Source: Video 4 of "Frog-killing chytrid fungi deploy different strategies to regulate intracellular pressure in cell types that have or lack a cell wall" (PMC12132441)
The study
The authors ask how the chytrid fungus Batrachochytrium dendrobatidis (Bd) regulates intracellular pressure in its two cell types, the zoospore, which has no cell wall, and the walled sporangium. They use live imaging, changes in external osmolarity and inhibitors.

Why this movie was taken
It is part of the basic description of untreated zoospores, looking at small round structures seen in brightfield. A live Bd zoospore is flattened under a 1.5% agarose pad in dilute salt solution (0.1X Bonner's salts, no added sorbitol or inhibitor) and stained with the membrane dye FM4-64. Left: brightfield, shown with an inverted lookup table (light and dark reversed). Middle: FM4-64, black on white. Right: merge, with FM4-64 in cyan over brightfield. Arrowheads mark example organelles chosen by the authors. Point-scanning confocal, 60x oil objective, one frame every 5 s for 2 min; clock in min:s. Scale bar 5 µm.

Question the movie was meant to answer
How does the membrane stain relate to the small round structures seen in brightfield, and what, if anything, happens to these structures over time?

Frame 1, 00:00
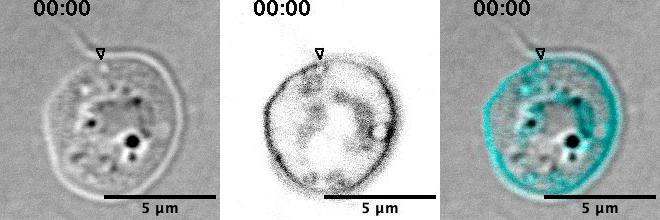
This Bd zoospore is normally a swimming, wall-less cell, so only its plasma membrane and the cortex beneath it separate the cytoplasm from a very dilute medium. Water should enter continuously by osmosis, and with no wall to resist swelling, the cell must export water or limit its entry. Many wall-less freshwater protists, such as Dictyostelium amoebae (PMC9344532), and the zoospores of some other fungi, do this with contractile vacuoles: membrane-bound compartments that fill, discharge at the surface and refill. The experiment asks whether the small round structures here are bounded by membrane and whether they behave that way.

At this moment the zoospore is intact and rounded, about 6 µm across under the pad, with its flagellum still extended. FM4-64 outlines a continuous plasma membrane and also labels internal membranes, including a broad arc around an unstained central region, possibly the membranes enclosing the nucleus and ribosome mass. The strongly refractile sphere is probably a lipid globule. The marked structure, pale in brightfield, lies just inside the plasma membrane near the flagellum and matches a small dye-poor spot at the edge of a dense cluster of stained membrane. A larger dye-free lumen, roughly 0.6 µm wide, lies against the membrane on another side, bordered by stain and matched by a fainter pale body. Both fit fluid-filled vacuoles, but a single frame cannot show whether they are filling, emptying or static. The brightest pale body, deeper in the stained cluster, has no clear lumen, so not every pale body can be identified yet.

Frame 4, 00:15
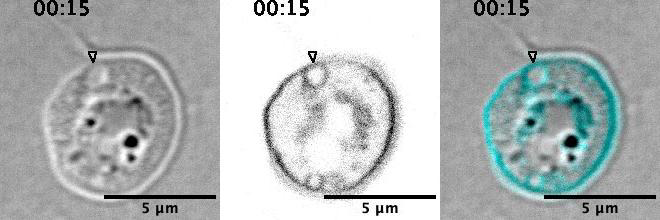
The zoospore is filling one water compartment while another has vanished, as expected of asynchronous contractile vacuoles. Near the flagellar base, the marked dye-poor spot swells over 15 s into a round lumen about 0.7 µm across, bounded by an FM4-64-stained membrane and pressed against the plasma membrane. Its pale brightfield counterpart enlarges too, so the brightfield body is a membrane-bound, probably watery vacuole.

At 5 s this compartment is irregular, and the dense membrane cluster of the first frame has loosened into smaller dye-poor spaces. At 10 s a second small, stain-bordered lumen lies directly beneath it; by 15 s that one is gone and the upper lumen is larger and rounder. This fits small vacuoles fusing into a bigger one, although the fusion is not caught. Ion transport into the lumen may also draw water in by osmosis, which nothing here reports. A smaller vacuole at the opposite side of the cell also opens, reaching about 0.5 µm by 15 s.

The lateral lumen and its brightfield body both disappear within the first 5 s and do not refill by 15 s. Rapid discharge fits, though it could have left the focal plane. The cell outline barely changes.

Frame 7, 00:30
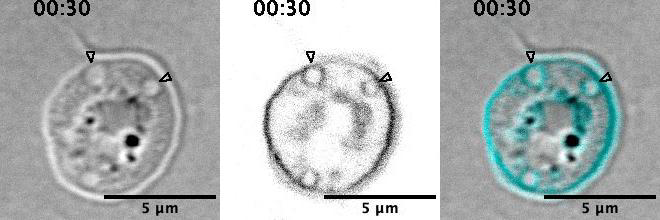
The zoospore is assembling a further water compartment at its cortex while the vacuole near the flagellar base passes its largest size. At the newly marked site, a diffuse patch of FM4-64-stained membrane lies under the plasma membrane at 20 and 25 s. By 30 s it has opened into a small dye-poor lumen about 0.5 µm wide with a stained border, matching a clearer pale body in brightfield. This fits a cluster of small vesicles or tubules filling and fusing into one vacuole, although the fusions are not resolved. The site lies about 2 µm along the cortex from the lateral compartment lost at the start, so it is probably a separate vacuole.

The flagellar vacuole peaks at about 0.85 µm at 20 s, then narrows to about 0.8 µm at 25 s and 0.65 µm at 30 s. If it stays roughly spherical, it has lost about half its volume in 10 s while its stained border remains intact, so contraction or partial emptying has probably begun. The vacuole at the opposite side keeps filling to about 0.6 µm at 25 s and is only slightly smaller at 30 s. The compartments therefore seem to run on separate schedules, while cell size stays steady.

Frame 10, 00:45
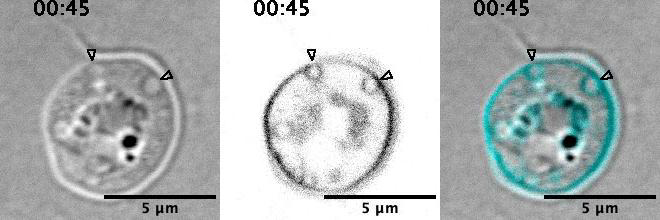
The zoospore's vacuoles are now in opposite phases: two shrink while others fill. The flagellar vacuole continues the decline that began after 20 s, narrowing from about 0.65 to 0.4 µm, and its pale brightfield body fades. This supports real emptying, though slow and incomplete, since a stained ring remains. The vacuole at the opposite side also shrinks from 35 s and is barely distinguishable by 45 s. Water probably leaves through a transient opening at the plasma membrane, but no pore is resolved and drift out of focus could contribute. In some amoebae, cytoplasmic pressure can drive this expulsion; the force here is unknown.

Meanwhile the second marked vacuole grows into a rounded lumen of roughly 0.65 µm by 40 s, bordered by FM4-64, and by 45 s it presses against the plasma membrane. On the flank away from it, a pale body brightens from 30 to 40 s over diffuse stain, and a partly bordered, dye-poor lumen of about 0.6 µm opens there at 45 s. Brightfield, which sees a thicker slice than the confocal stain, may show this vacuole before it reaches the optical plane. At 45 s another bright body appears about 0.6 µm inward from the shrinking flagellar vacuole, with no stained lumen, perhaps a compartment above or below that plane. Because growth and shrinkage coincide in one plane while the cell outline holds steady, a uniform focal shift is an unlikely explanation.

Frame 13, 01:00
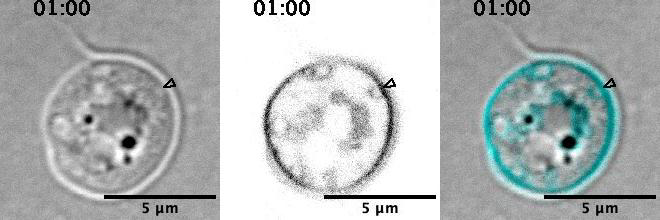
The zoospore completes one emptying at the flagellar base and begins filling a lumen beside it. The flagellar vacuole keeps narrowing at 50 s, and by 55 s its lumen is gone, leaving an FM4-64-stained patch at the plasma membrane that is densest just as the lumen closes. Vacuole membrane therefore probably stays at the site, folded or broken into vesicles, instead of all merging into the cell surface. By 60 s a new dye-poor lumen, about 0.5 µm wide, has opened next to the patch, roughly 0.4 µm along the cortex from the old one. It could be the same vacuole refilling from retained membrane or a neighbour taking over. A neighbour is plausible, because a bright brightfield body was already present just inward at 50 s, before the first lumen closed, without a stained lumen in this plane.

The second marked vacuole has now switched from filling to contracting: it shrinks steadily against the plasma membrane and by 60 s is a small stained remnant, its pale brightfield body nearly gone. Stepwise shrinkage over 15 s suggests gradual expulsion through a narrow opening, which is not resolved. The pale compartment on the opposite flank persists, its lumen steady at about 0.6 µm, and the cell outline holds steady, consistent with staggered vacuoles offsetting water entry.

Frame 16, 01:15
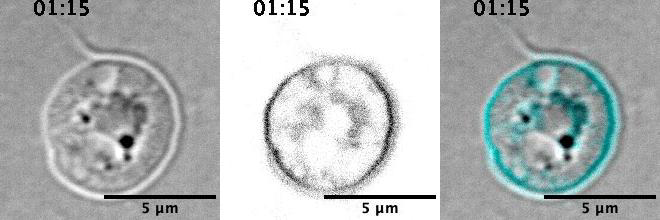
The zoospore is filling a second vacuole at the flagellar base, beside the one that emptied. The lumen that opened next to the FM4-64-stained patch widens steadily from about 0.5 to 0.75 µm, and its pale brightfield body grows with it. The patch itself thins only slightly, no more than overall fading of the dye could explain. Stored membrane may supply the expanding lumen, but this movie does not show the patch being used up, and fusion is not resolved.

Elsewhere the cell is emptying. The second marked vacuole persists as a tiny lumen to 70 s, then fades until it is barely separable from the plasma membrane by 75 s, with no sign of refilling yet. The compartment on the opposite flank, still open at 60 s, loses its dye-poor lumen by 65 s; its pale body shrinks to a small bright spot and is gone by 75 s. It too probably discharged, although focus loss is possible. On the side away from the flagellum, a new lumen opens near the vacuole that emptied there earlier, reaching roughly 0.5 to 0.6 µm, and a pale body becomes clear over it by 75 s, so another vacuole is filling. Cell outline remains steady.

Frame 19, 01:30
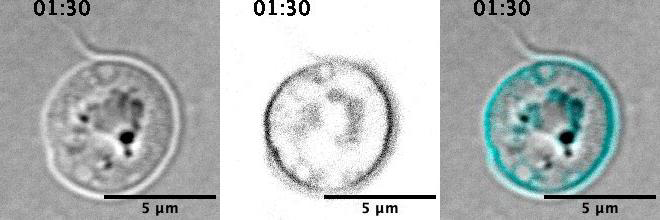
The zoospore now begins to empty the second flagellar vacuole, so filling and emptying recur within about half a micrometre of the same cortical place. The lumen reaches about 0.85 µm at 80 s as a round compartment ringed by FM4-64, then drops to roughly 0.55 µm by 85 s, close against the plasma membrane. It changes little by 90 s, and its brightfield body is smaller. The largest sizes, at 20 s and 80 s, lie about a minute apart. Contraction begins more abruptly than in the first cycle, with perhaps three quarters of a spherical lumen's volume lost in 5 s, but then stalls. FM4-64-stained membrane still lies beside the shrinking lumen, consistent with vacuole membrane staying at the site.

On the side away from the flagellum, the vacuole that was filling reaches about 0.65 µm by 80 s and holds that size to 90 s, matching a clear, round pale body. It has therefore finished filling and pauses full; vesicle fusion and osmotic water entry are likely but not resolved. A neighbouring small lumen is faint at 85 s and less distinct at 90 s, so its fate is unclear. Cell outline remains steady.

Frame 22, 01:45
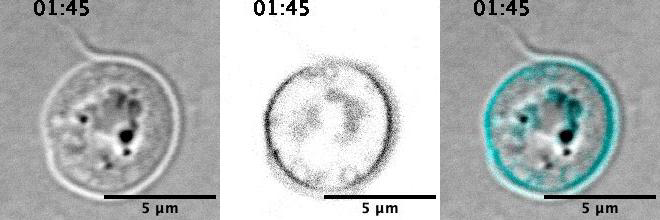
The zoospore finishes most of its second flagellar emptying while a neighbour on the far side fills. The flagellar vacuole holds at about 0.55 µm to 95 s, then shrinks through 100 s to a small dye-poor remnant by 105 s, as its pale brightfield body fades. Its emptying therefore comes as a fast drop, a pause of about 10 s and a slower decline, about 25 s from its peak. FM4-64-stained membrane again stays beside the remnant, consistent with local retention.

Away from the flagellum, the vacuole that had been full stays open at about 0.6 µm to 100 s and looks only slightly reduced at 105 s. The neighbouring compartment, whose fate was unclear, opens distinctly at 95 s as a pale body with a stained border. Its lumen widens by 100 s to roughly 0.6 µm and is still open, about 0.5 µm, at 105 s. So one vacuole empties, one has just begun to shrink at most, and one has newly filled: the compartments are independent rather than strictly alternating or contracting together.

Brightfield bodies away from the flagellum look weaker at 105 s than their stained lumens do, perhaps a small focal change. Water expulsion is likely, but no opening is resolved. Steady cell size fits export roughly balancing osmotic entry.

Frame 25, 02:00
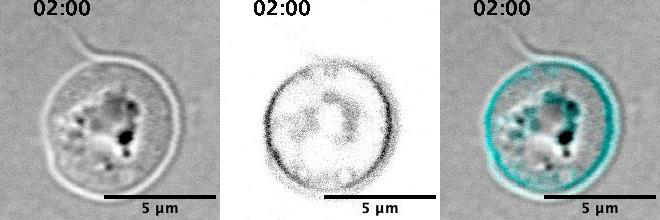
The zoospore ends the movie with one vacuole filled while others rest or empty. On the side away from the flagellum, the neighbouring compartment that opened last stays open throughout as an FM4-64-bordered lumen of roughly 0.5 to 0.6 µm and is round and clear at 120 s. The older vacuole beside it shrinks to about 0.5 µm at 110 s and is no longer distinct by 115 to 120 s, with its pale body also gone. Two vacuoles about 2 µm apart are thus in different phases again, one emptied and one full, which a uniform focal shift would not produce.

At the flagellar base, a small dye-poor remnant persists among stained membrane, fading by 120 s, and no large lumen re-forms. That resembles the patch left after the first emptying, so this site may be between cycles. Internal FM4-64 signal is weaker than at the start, so faint borders could now be missed.

Across two minutes, the clearest pale brightfield bodies match membrane-bordered lumens that fill and shrink while cell area stays within about 5%. This supports contractile vacuoles exporting osmotic water, though expulsion itself and its driving force remain unseen.

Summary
This wall-less zoospore sits in very dilute medium, so water should enter by osmosis continuously. It appears to cope with several small contractile vacuoles beneath the plasma membrane, each filling and shrinking on its own schedule. The vacuole near the flagellar base swells to about 0.85 µm at 20 s, narrows, and loses its lumen by 55 s, leaving an FM4-64-stained patch. A lumen opens beside the patch by 60 s, peaks near 80 s and is a remnant by 105 s, giving a period of about a minute if the two count as one cycling site. A second marked vacuole opens at 30 s, peaks around 40 s, and is a remnant at 60 s. Others fill and fade on the flank and away from the flagellum, where one fills by 25 s and empties by 45 s, another is full from 80 to 100 s and gone by 115 s, and a third opens at 95 s and stays open. Cell area stays within about 5%, as expected if export roughly balances entry. Ion-driven filling, vesicle fusion and discharge through a transient pore are known from Dictyostelium (PMC5012570, PMC9344532) but not resolved here.

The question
The movie answers the first part clearly for the marked structures: the pale brightfield bodies match dye-poor lumens bordered by FM4-64, so they are membrane-bound compartments, best seen at 30 s. The match is not complete. The flank body brightens 10 to 15 s before a stained lumen appears, and a bright body near the flagellar base at 45 to 50 s has none; they may lie outside the thin confocal slice. The structures are dynamic: they grow, shrink and disappear, and the flagellar base does so twice (0–55 s and 60–105 s), in lumens about half a micrometre apart. Opposite changes in one focal plane, at 30–40 s and again at 115–120 s, argue against simple focus drift. That they are contractile vacuoles expelling water is strongly supported but only partly shown, because neither discharge outside nor sensitivity to osmolarity is tested here. In the study's companion brightfield movie, untreated zoospores show pale bodies coming and going, whereas the cells shown in 100 mM sorbitol or 50 nM of the vacuolar-ATPase inhibitor bafilomycin A1 show no comparable cycling. That fits osmotic filling powered by proton pumping, though only one cell per treatment is shown.

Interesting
First, stained membrane at the flagellar base is densest just as the first lumen closes, and a new lumen opens beside it. Vacuole membrane may be retained there rather than absorbed into the plasma membrane, as in kiss-and-run discharge of the Dictyostelium vacuole (PMC9344532). Whether the second lumen is the same vacuole refilled or a neighbour is open, since a brightfield body already lay nearby before the first closed, and the patch is not visibly used up. Low to moderate confidence; faster volumetric imaging with a tagged vacuolar proton pump could test this.

Second, emptying speeds differ. The flagellar vacuole takes about 30 s the first time, and the second time drops sharply in 5 s, pauses and then finishes; the lateral lumen at the start vanished within 5 s. In a companion brightfield movie of an untreated zoospore with finer time sampling, a pale body about 0.75 µm wide held near that size for roughly 10 s and then collapsed in about 4 s, so rapid loss may be normal. Slow shrinkage could mean a narrow pore, weak driving pressure, several partial releases or a vacuole sliding out of the optical slice. Low to moderate confidence; subsecond imaging in three dimensions, with and without actin inhibitors, would help.

Third, a sphere 0.85 µm across holds about 0.3 fL, probably under 1% of cell volume; for comparison, vacuoles occupy about 2% of mature zoospores of another chytrid, Rhizoclosmatium (PMC8887899). If each empties once a minute, several vacuoles might export around 1–2% of cell volume per minute, suggesting low membrane water permeability. This is speculative; measuring all vacuoles in three dimensions, and swelling after blocking them, would test it.

